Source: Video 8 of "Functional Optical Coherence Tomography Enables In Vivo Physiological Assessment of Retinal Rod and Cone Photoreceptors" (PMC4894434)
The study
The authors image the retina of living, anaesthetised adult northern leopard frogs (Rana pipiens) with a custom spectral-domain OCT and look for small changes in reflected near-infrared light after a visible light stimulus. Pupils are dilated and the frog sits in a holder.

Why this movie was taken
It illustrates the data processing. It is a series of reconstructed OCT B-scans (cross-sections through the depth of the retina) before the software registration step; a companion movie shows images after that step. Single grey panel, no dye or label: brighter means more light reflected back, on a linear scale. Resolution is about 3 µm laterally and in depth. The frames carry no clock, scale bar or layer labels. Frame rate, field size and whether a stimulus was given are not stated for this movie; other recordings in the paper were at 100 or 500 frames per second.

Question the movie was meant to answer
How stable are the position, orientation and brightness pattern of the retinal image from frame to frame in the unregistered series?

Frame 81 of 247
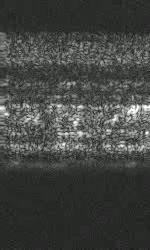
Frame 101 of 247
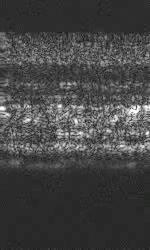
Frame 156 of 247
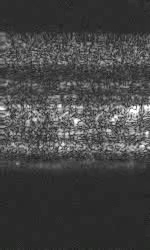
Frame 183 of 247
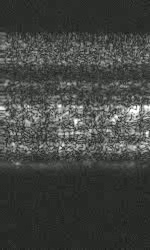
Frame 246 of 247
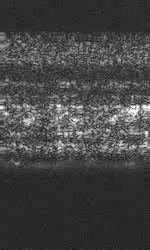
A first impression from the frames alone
A broad scattering body builds up slowly where the bright pair was lost. Frames: the site is nearly featureless at 113-120, has faint grain at 134 and 156-162, then a compact body at 183-190 that is broader and brighter at 211-218 and 239-246. The kymograph shows the same band strengthening in successive deep phases and still rising at the end. Inference: this is a second, slower process on top of the fast switch. It could be continuing outer-segment length change, water movement or swelling, or slow out-of-plane drift bringing in another scatterer. Its growth at equal rocking phase argues against rocking alone.

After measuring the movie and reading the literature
Late bright spot is probably drifting image grain
One bright patch in a frog's photoreceptor layer does strengthen late in a single recording, but an equally bright patch lay at the same spot in the first frames and faded before anything abrupt happened, so slow drift of the image grain is the likelier cause, although photoreceptor changes were modestly larger late in the movie.

What cannot be tested comes first: there is no volume scan, no stimulus record and no independent recording, so the cause of this change is open. The finding rests on one site in one recording; Movie 9 is the same recording after registration.

The brightening is real. The movie holds about 112 distinct images in 247 frames, and the retina rocks with a period of 27.7 frames. At frames 98-101 the outer retina switches abruptly while the inner plexiform layer does not (correlation 0.77 against 0.94). At the reported site the mean stays near 115-118 until about frame 180, then reaches about 136 for frames 205-247. It rises at matched rocking phase in 6 of 11 post-switch bins and also in Movie 9, so the reader was right that rocking alone cannot explain it. It does not build steadily from frame 127, and it fades in shallow phases.

A newly added process is not shown. A patch of similar brightness lay within two pixels in frames 1-15, 178 against 184, and faded before the switch. Cycle averages 45 frames apart fell by 16.3 then, against a largest rise of 17.6 later. The largest change anywhere in the photoreceptor band at that spacing was 22.0 before and 18.1 after. Two-cycle pattern correlation was 0.877 before, in one interval, and 0.870-0.881 after, in three overlapping ones.

Several measurements go the other way. At equal spacing the spread of photoreceptor change grew modestly, from 3.0-3.5 to 3.4-4.4 at 45 frames and from 4.0 to 4.4-5.5 at 72, while the inner plexiform layer barely changed. At 72 frames the site's earlier fall (10.1) was well short of its later rise (up to 22.5). The site's patch also went from ordinary to among the fastest 7%, although it was chosen for looking striking. The early and late textures do not match beyond chance, so return of the same scatterer is not shown either.

Ordinary slow speckle change with small tissue motion is the best account, at about 70%; a slow light-driven change keeps about 20%. The paper does not discuss this spot but shows slowly rising pixels after a flash (Fig. 4d2) and slow signals without one (Fig. 3). Speckle change over seconds is published for human retina (PMC6692410), and slow light-driven expansion for rat (PMC11186825).

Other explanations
1) Slow stimulus-evoked outer-segment or subretinal change altering local interference (about 20%). For: outer-retina switch like the paper's flash response; the modest, PR-specific rise in change late in the movie with IPL unchanged; body patch faster than before. Against: onset about 80 frames after the switch; an opposite swing of similar size at the same site before it; changes of both signs; stimulus not stated.
2) Recovery of the original scatterer (about 6%). For: same position and brightness as in frames 1-15. Against: texture match within the null, and whole-PR similarity to frames 1-15 does not recover (0.70, then 0.65).
3) Rocking or registration alone (about 3%). For: phase-modulated brightness. Against: rise at matched phase and in registered Movie 9. The first reader's rejection of rocking alone is supported.
4) Saturation, duplicates or compression (about 1%). Against: no pixels at 250 or above at the site in the cycle windows, duplicates removed.

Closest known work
Nearest: PMC4894434 (source, opened): slow pixel-scale signals of both signs in frog outer segments, and slow signals without a flash. Same species, layer and method; what is left as new is only this one spot's time course.
PMC6692410 (opened, passages): speckle patterns in living human retina change considerably over seconds, with diffusion and uncorrected tissue motion likely dominant. Same kind of slow change; human, full-field phase imaging.
PMC11186825 (opened, passages): rat outer-segment response peaking within about 1 s and subretinal expansion near 20 s. Makes rival 1 plausible; nanometre phase data, not spot brightness.
PMC9013890 (opened, passages; review): frog outer-segment shrinkage and phototropic swing. Relevant to the switch, not to this spot.
PMC4428573 and PMC3809571 (phototropism) could not be opened.

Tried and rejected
Corrected from my first version: I said inner retina never drifts as much; in absolute units that holds (0 IPL sites reach 10 units), but relative to brightness the largest IPL slope before the switch (0.253) exceeds the body's 0.203. I also said the earlier swing was as large; it is similar at a 45-frame gap but smaller at a 72-frame gap (-10.1 versus up to +22.5) and at matched phase. I also said change was no larger after the switch; the slope test agreed (PR SD 5.5 before, 4.9 after) but its spans differ, and the equal-span test shows a modest increase.
Movie 9's automatic peak was a different site (y112, x35), so y120, x28 was re-measured there. The relation to recovery was tested and not supported. One script failed. Several literature searches, two of them on phototropism with mostly irrelevant hits, found no report of this spot. Overlapping comparisons are not independent, so no p-values are used.

